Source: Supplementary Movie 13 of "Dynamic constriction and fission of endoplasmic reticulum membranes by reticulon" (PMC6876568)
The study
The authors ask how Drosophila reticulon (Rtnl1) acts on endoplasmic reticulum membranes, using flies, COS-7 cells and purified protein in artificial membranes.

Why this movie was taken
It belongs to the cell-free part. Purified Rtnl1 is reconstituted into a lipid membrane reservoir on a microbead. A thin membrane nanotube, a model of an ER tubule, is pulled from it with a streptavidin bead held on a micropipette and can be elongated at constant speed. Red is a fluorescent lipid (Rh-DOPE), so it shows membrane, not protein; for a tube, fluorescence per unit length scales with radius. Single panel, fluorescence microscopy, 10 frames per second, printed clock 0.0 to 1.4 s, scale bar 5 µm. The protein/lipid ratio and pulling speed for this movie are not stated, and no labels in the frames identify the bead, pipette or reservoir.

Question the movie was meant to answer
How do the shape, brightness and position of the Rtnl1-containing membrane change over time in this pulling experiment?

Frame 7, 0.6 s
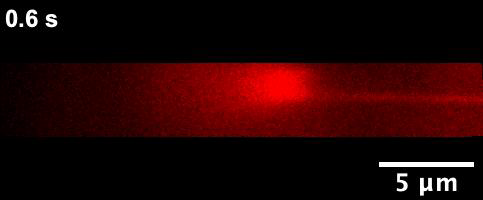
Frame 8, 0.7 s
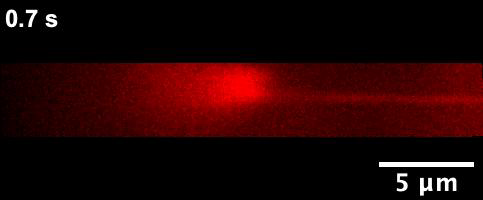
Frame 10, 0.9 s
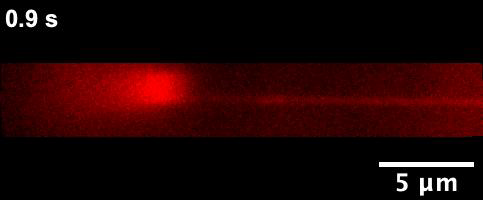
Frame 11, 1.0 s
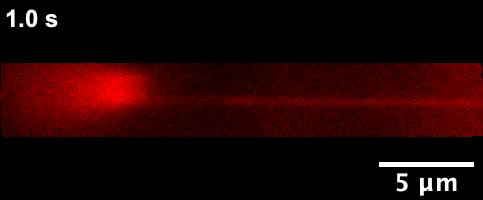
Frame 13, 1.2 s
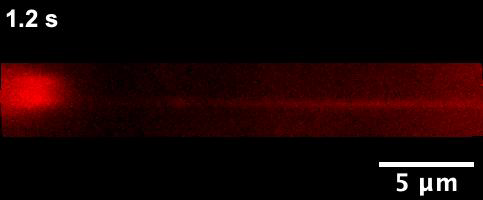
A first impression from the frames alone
The neck holds at about half the tube's lipid signal, then falls abruptly: possible two-radius coexistence before failure. Seen: the stretch behind the body reaches about half the Rh-DOPE signal of the tube beyond by 0.7 s, stays near that level to 1.1 s (slight recovery at 0.8 s) while lengthening, and drops to under a third only at 1.2 s. Established: lipid signal per unit length scales with tube radius, so a uniform tube whose supply lags should narrow smoothly. Inference: a plateau with a marked boundary, followed by a sudden drop, looks more like two tube states side by side, with a narrow one growing at the expense of a wide one until it becomes unstable. Protein-dependent constriction, for example a higher Rtnl1 density in the narrow part, could stabilise such a state. A narrow domain that grows by a moving boundary would differ from simple viscous thinning. Faint signal and glow from the body could produce a false plateau.

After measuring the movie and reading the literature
Steady thin neck; sudden drop is probably fission
In one pulled membrane tube containing reticulon, the stretch beside the moving lipid-rich body stays at roughly 60-70% of the brightness of the rest, and the sudden dimming in the last frame before the tube vanishes also affects tube well beyond that stretch, so it looks more like the tube breaking during that exposure than a second stable tube width giving way.

What could not be tested comes first. There is no lipid-only tube movie, labelled protein, calibrated radius or stated exposure time, so causes are inferred, and everything rests on one tube, with one fainter tube for comparison.

The tube joins a lipid-rich body moving left at about 22 µm/s to a reservoir beyond the right edge. The first reader saw the stretch next to the body hold at half brightness, then collapse, and proposed two coexisting tube widths.

The hold is real but shorter and shallower than described. In frames 10-12 the neck reads 16.7, 15.9 and 16.0 counts, or 0.59-0.65 of the distal tube, with tube-free frames at zero. Fits that let the width vary give 0.69-0.81 for frames 9-12. Frames 8 and 9 carry glow from the body, so the supposed early plateau and recovery are not established. An earlier version of these numbers was biased by a row-count error of mine and has been replaced.

The sharp boundary is not supported. The neck is flat, but past the bright segment the tube recovers over about 4 µm, and a saturating ramp fits better than a step (BIC 253.8 against 263.2).

The drop is real but not a neck event. In frame 13 the neck, the segment and the next 5 µm fall to 0.53, 0.59, 0.69 and 0.72 of frame 12, the far tube rises to 1.20, and total signal is nearly conserved. Three of three earlier frame pairs show nothing similar. In the next frame only a remnant at the right is left. A tube that breaks near the body partway through the exposure and springs rightward would look like this, and that model beats a neck-only change (RMS 45-55 against 91). It does not beat a front placed freely along the tube (49), and its fitted fraction is loose. I put it at about 60%.

What remains is a thin neck near a reservoir, which the paper reports. Fig. 5b uses this movie, marks the neck and plots greater curvature there (7 tubes near, 20 far); the text describes a plateau under constant pulling and fission near reservoirs. Supplementary Fig. 4e shows bulges moving apart as such a tube elongates. By eye, Fig. 5b shows every second movie frame and omits frame 13.

Movie 12 has a similar dim zone by the body in frames 10-13, yet breaks at the other end. Thin and thick domains with friction-driven scission are known for BAR proteins.

The remaining lesson is practical: the last frame before a break may already contain it.

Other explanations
(a) Two coexisting radii, the narrow one growing until it fails: about 7%. For: flat neck, growing length, step far better than a uniform tube (BIC 263.2 v 325.1). Against: saturating ramp better still (253.8); the drop crosses the supposed boundary. Whether material crosses the boundary is untested: distal texture tracking failed. Constant segment/body speed ratio 0.785 fits whole-tube stretching, but with a fitted anchor, so it is no test.
(b) A thinning front that ran most of the way along the tube in 0.1 s before break: about 25% for the drop. Fits as well with one more parameter; needs the distal tube to thicken by 20% while still pulled.
(c) False level from glow, defocus or compression: about 10% for frames 10-12, likely a real contribution in frames 8-9. Neck Gaussian widths are larger in frames 10-12 (4.1-4.7 v 3.1-3.4 px), so a fixed window may understate the neck; blocks are visible.
(d) Inherited bead pattern: the segment a bulge and the neck a pre-constricted stretch that elongates. About 25% as contributor. Fig. 4a shows beads; Supp. Fig. 4e shows bulges of an Rtnl1 tube moving apart during elongation, by eye.

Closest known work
PMC6876568 (source, opened): same tube; thinner near the reservoir, plateau of curvature and force, fission near reservoirs. Left as new: only the time-resolved neck profile of one tube and the likely mid-exposure break, a measurement note.
PMC5576516 (BAR friction-driven scission, opened): nearest for the two-radius idea; thin scaffolded and thick bare domains on one tube, steady state under pulling, abrupt scission. Differs: rigid peripheral scaffold, labelled protein, lysis of the bare part.
PMC9303997, PMC12778047, PMC4634128 (abstracts only): friction-driven scission by ESCRT-III, a review of it, and protein domains along tubes.

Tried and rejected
Window sums in checks, and fits on them in checks: biased by a row-count error, replaced by; conclusions held, but the fission model's lead shrank and a ramp now clearly beats a step. Free-width fits raise the neck ratio to 0.69-0.81. Distal texture tracking gave inconsistent shifts. Affine-stretch test is circular with a fitted anchor. Neck-only drop rejected for frame 13. Frames 8-9 dropped from the clean plateau because of body glow.

